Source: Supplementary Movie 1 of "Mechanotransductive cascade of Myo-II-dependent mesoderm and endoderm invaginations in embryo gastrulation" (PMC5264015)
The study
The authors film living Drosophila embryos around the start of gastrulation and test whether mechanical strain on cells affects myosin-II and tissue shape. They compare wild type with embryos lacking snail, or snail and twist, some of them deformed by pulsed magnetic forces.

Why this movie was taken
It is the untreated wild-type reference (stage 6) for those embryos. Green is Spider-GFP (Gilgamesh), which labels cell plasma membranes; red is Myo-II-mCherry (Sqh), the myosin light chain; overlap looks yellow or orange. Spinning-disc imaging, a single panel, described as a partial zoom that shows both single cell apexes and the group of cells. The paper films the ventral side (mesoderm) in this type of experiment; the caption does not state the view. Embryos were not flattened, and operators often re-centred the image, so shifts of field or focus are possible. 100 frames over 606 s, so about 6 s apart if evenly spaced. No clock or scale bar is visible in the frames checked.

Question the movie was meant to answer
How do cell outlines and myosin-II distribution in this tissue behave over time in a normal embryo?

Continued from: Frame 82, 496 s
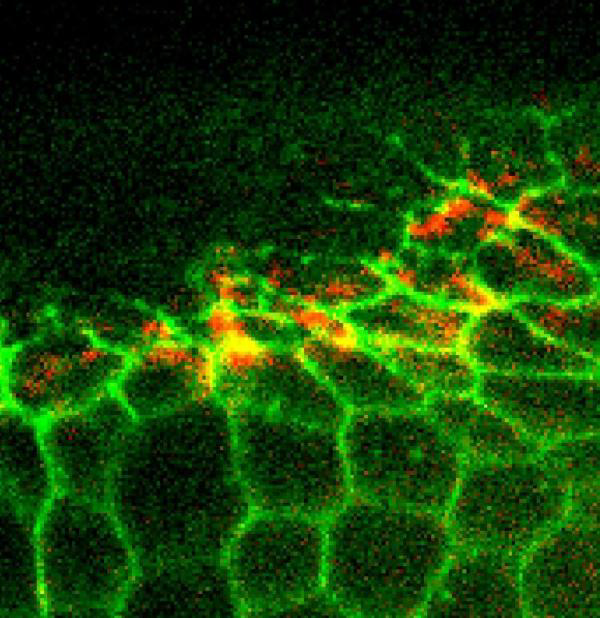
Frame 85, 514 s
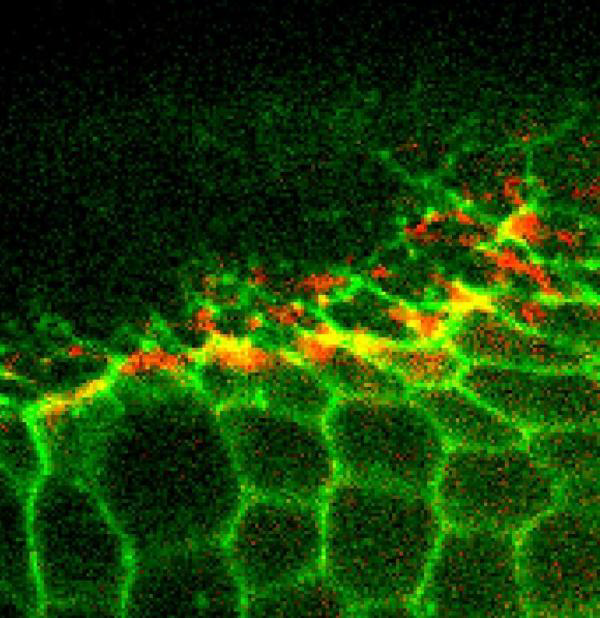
The inner active row now disappears quickly from the section, and its myosin-II joins that of its neighbours in an almost continuous chain across the sheet. In the deeper-cut left cell, the loose medial cluster thins while Sqh-mCherry appears along the inner contact from 508 s and forms a line by 514 s. That contact has moved outward, reducing the visible apex to a strip, fastest after 502 s. The cell to its right loses its clear interior as its band compacts above the deeper cell. Constriction probably contributes, with tension aligning actomyosin across junctions, but so fast a loss also fits apices rotating and sinking below the plane. The surface on the left has withdrawn further while deeper cells still move toward it, leaving an almost empty space beyond the belt, so a shallow groove is probably opening there.

At upper right, two medial sheets condense, one into a streak and the other into a wedge against an inner vertex, while the outermost band thins to an arc, so turnover persists. Diffuse medial myosin strengthens one cell further in. Deeper cells lack medial clusters, and their outer ends follow the contracting row, probably pulled by it.

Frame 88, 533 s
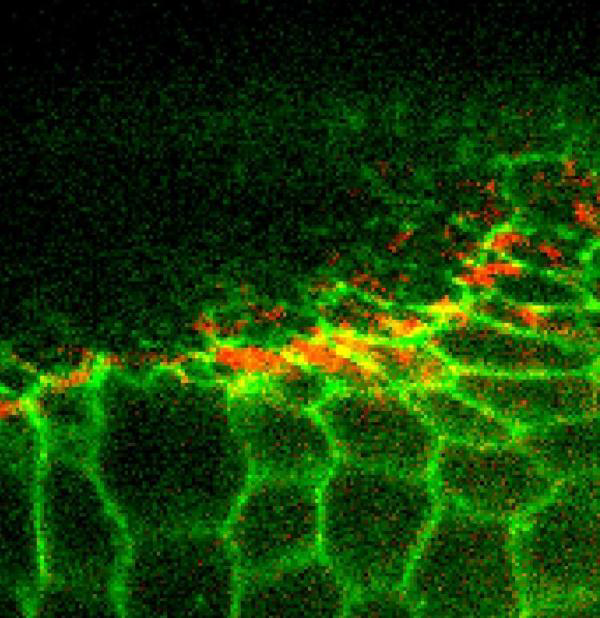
The sheet is folding inward: the active cells draw their myosin-II into a tight belt as the surface beyond it drops out of the section. Two neighbouring Sqh-mCherry masses stay dense as the clear cell area beneath them shrinks to crowded Spider-GFP borders, mainly by 526 s, and deeper cells now meet the belt almost directly. Beyond the belt on the left lies a nearly empty space, bounded on its far side by faint out-of-focus signal near the embryo's original rim. The rim has not withdrawn although the surface has, so this is most likely the ventral furrow's groove rather than a tilted embryo.

On the left, the myosin band over the large deeper cell thins from 520 s to broken specks by 533 s, while a side contact appears sharply there, as expected if that cell is turning side-on.

At upper right, a long medial streak collapses by 520 s into a compact cluster, then spreads along a contact, while the outermost arc disperses. Cells inside it become thin across the fold and long parallel to it. Their far ends leave the field, so stretching cannot be measured; anisotropic constriction, mostly across the fold as in other work (PMC5440693), would give the same shape. They remain mostly myosin-poor.

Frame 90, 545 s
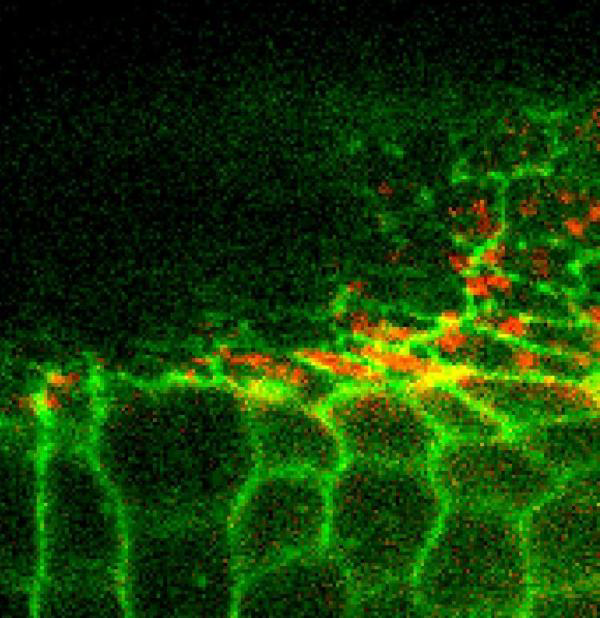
The contractile belt is spreading into the thin cells at its right, while the apices at its centre stay closed and the groove beyond it deepens. The first long, thin cell there gains a Sqh-mCherry cluster at its end nearest the belt and another midway along by 539 s, and both persist at 545 s as the cell becomes thinner across. Its inner contact also collects myosin, most strongly at the vertex joining the belt. Recruitment has therefore followed thinning in this cell; whether it was stretched is unknown, because its other end lies outside the field. That order would fit recruitment triggered by strain, by neighbouring tension or by the advancing developmental programme.

In the belt, the two dense masses become narrower oblique streaks parallel to crowded Spider-GFP borders, as expected for actomyosin aligned by tension. The leftmost mass breaks up, and the large left cell's outer contact becomes a clearer membrane line with less myosin.

The surface on the left withdraws by another sixth of a cell width while deeper cells still move toward it, so apices are probably turning into the near wall of the groove and some apparent losses of myosin may be apices leaving the plane. Deeper cells still lack distinct medial clusters.

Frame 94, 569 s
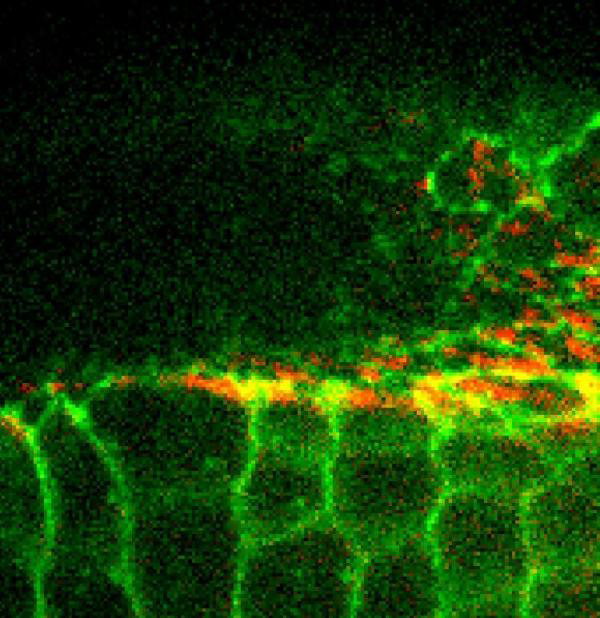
The belt's cells are turning into the near wall of the furrow, and their myosin-II forms a straighter, more continuous line along it. The rounded outer ends of deeper cells flatten against that line and their side contacts straighten, so they are now seen increasingly side-on, with apical myosin facing the groove. On the left, myosin returns along the large cell's outer contact from 557 s and concentrates toward the central belt by 569 s.

At the belt's right, where the groove has not yet cut through the section, the thin cells are constricting too. In the second long cell, diffuse Sqh-mCherry present at 545 s condenses into a medial streak by 563 s as the apex narrows to a thin spindle between bright Spider-GFP borders. Recruitment and narrowing overlap here, so the order cannot separate strain feedback from the developmental programme.

Farther left, a little cell's two side contacts converge to a point by 563 s. The cell may be wedging at its apex, but the section could equally be catching its edge as the wall turns. At upper right, clusters along one contact disperse while a newly outlined cell shows a medial streak; it probably belongs to the groove's far bank. Deeper cells still lack medial clusters.

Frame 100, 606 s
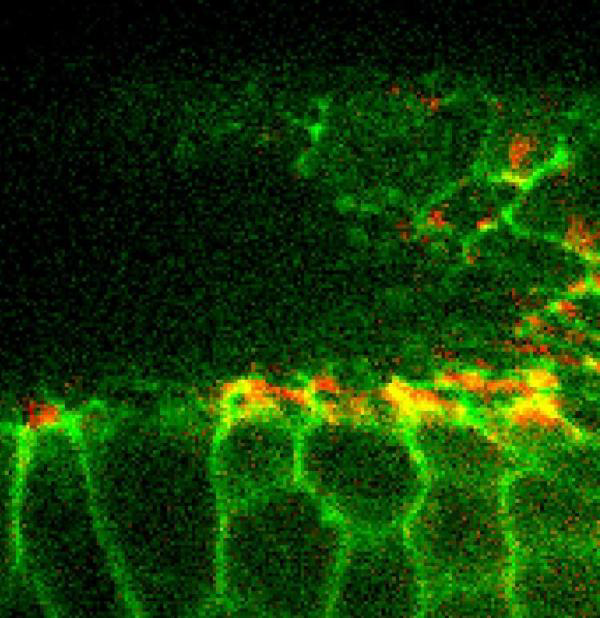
The furrow now lies open across most of the field, and the cells along its near wall hold myosin-II at apices that face the groove. Their long side membranes run inward from a thin, straight apical line. Since 306 s the surface on the left has withdrawn from the section by about 1.7 cell widths while deeper cells have moved a similar distance toward it, so two to three rows' worth of surface has been taken up by constriction and sinking. A group of cells remains beyond the groove at upper right, with myosin patches on the side toward it, probably the far bank.

At the groove's right end, the last open apices are closing as myosin gathers into shorter, thicker masses. The second long cell's clear spindle shrinks steadily as its Spider-GFP borders converge, and by 606 s it is almost lost between Sqh-mCherry bundles.

On the left, myosin over the large cell retreats to the vertex beside its right contact by 588 s. The little cell's convergence to a point does not last: its outer end reopens by 582 s, then gains a myosin cap by 594 s that compacts to one side. In the far bank, one medial streak breaks up as a neighbour forms a new cluster. The fold is open but not closed or internalised, and this reference cannot separate strain feedback from developmental patterning.

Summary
In ventral furrow formation, known from other work, myosin-II contracts actin across cell apices and junctions carry the tension between cells. In this movie, the cells stayed broad until about 240 s, with only transient junctional myosin, as at 116–141 s; outlines emerging then mostly reflected changes in the optical section. Patchy bouts followed at 245–349 s: clusters formed, condensed toward contacts or vertices and dispersed. Most left no lasting shrinkage, but one cell with persistent junctional myosin shrank steadily from about 312 s. From 361 to 410 s, myosin became strong and nearly simultaneous along the outer cells.

From about 330 s the deeper cells began to shorten toward the active edge and the sheet moved that way. Visible myosin then reached successive inner rows (416–514 s) and became a supracellular belt. From about 373 s the surface beyond it withdrew from the section while deeper cells still approached, and by 533–606 s a groove had opened: the ventral furrow, its near wall lined by apical myosin and seen side-on, with probable far-bank cells beyond. It had not closed or internalised by 606 s.

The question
The movie answers this well in outline. Myosin goes from sparse speckle (0 s) to isolated clusters (306 s), an active outer row (410 s), linked medial and junctional networks (496 s) and a dense belt (from 533 s). Cell outlines go from broad polygons (306 s) to apices short across the fold and long parallel to it (496–569 s). The small cell lost about half its area between 337 and 447 s as its mean myosin rose about fourfold. Neighbours kept their contacts where I could follow them.

Rates and onset order are less certain. One fixed plane may miss apical myosin over deeper cells, so part of the inward advance may be apices arriving in the section; sinking also removes constricted apices from view. Wider wild-type movies of the study show the same sequence ending in a furrow. In its snail-depleted movie, cells stay broad and form no belt, so the belt probably depends on the mesodermal programme. This movie alone cannot test whether strain recruits myosin.

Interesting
1. A deeper cell lost about half its area between 312 and 447 s, mostly across the future fold, before medial myosin was visible in it; another lost a third by 410 s. A pull toward the edge would have lengthened them, so apices above the section may already have been contracting. Confidence is moderate for the shortening, low for the cause, because tilt could contribute. Full-depth stacks with apical surface projection would test it.

2. Two unusually small cells, one well inside the sheet, were among the first with myosin clusters (263–306 s). Small apices may start earlier, or simply sit at a favourable depth. Confidence is low, with only two cells. Apical area and myosin onset could be correlated across many surface-projected embryos.

3. A thin cell gained myosin first at its belt-facing end and midway along (539–545 s), and its inner contact was strongest at the vertex joining the belt. Tension may bias where actomyosin assembles, or myosin may flow there. Confidence is low: the cell's other end lay outside the field, so stretch was not measured. Severing the belt beside such cells while imaging a Rho sensor and tracking myosin flow could separate these.

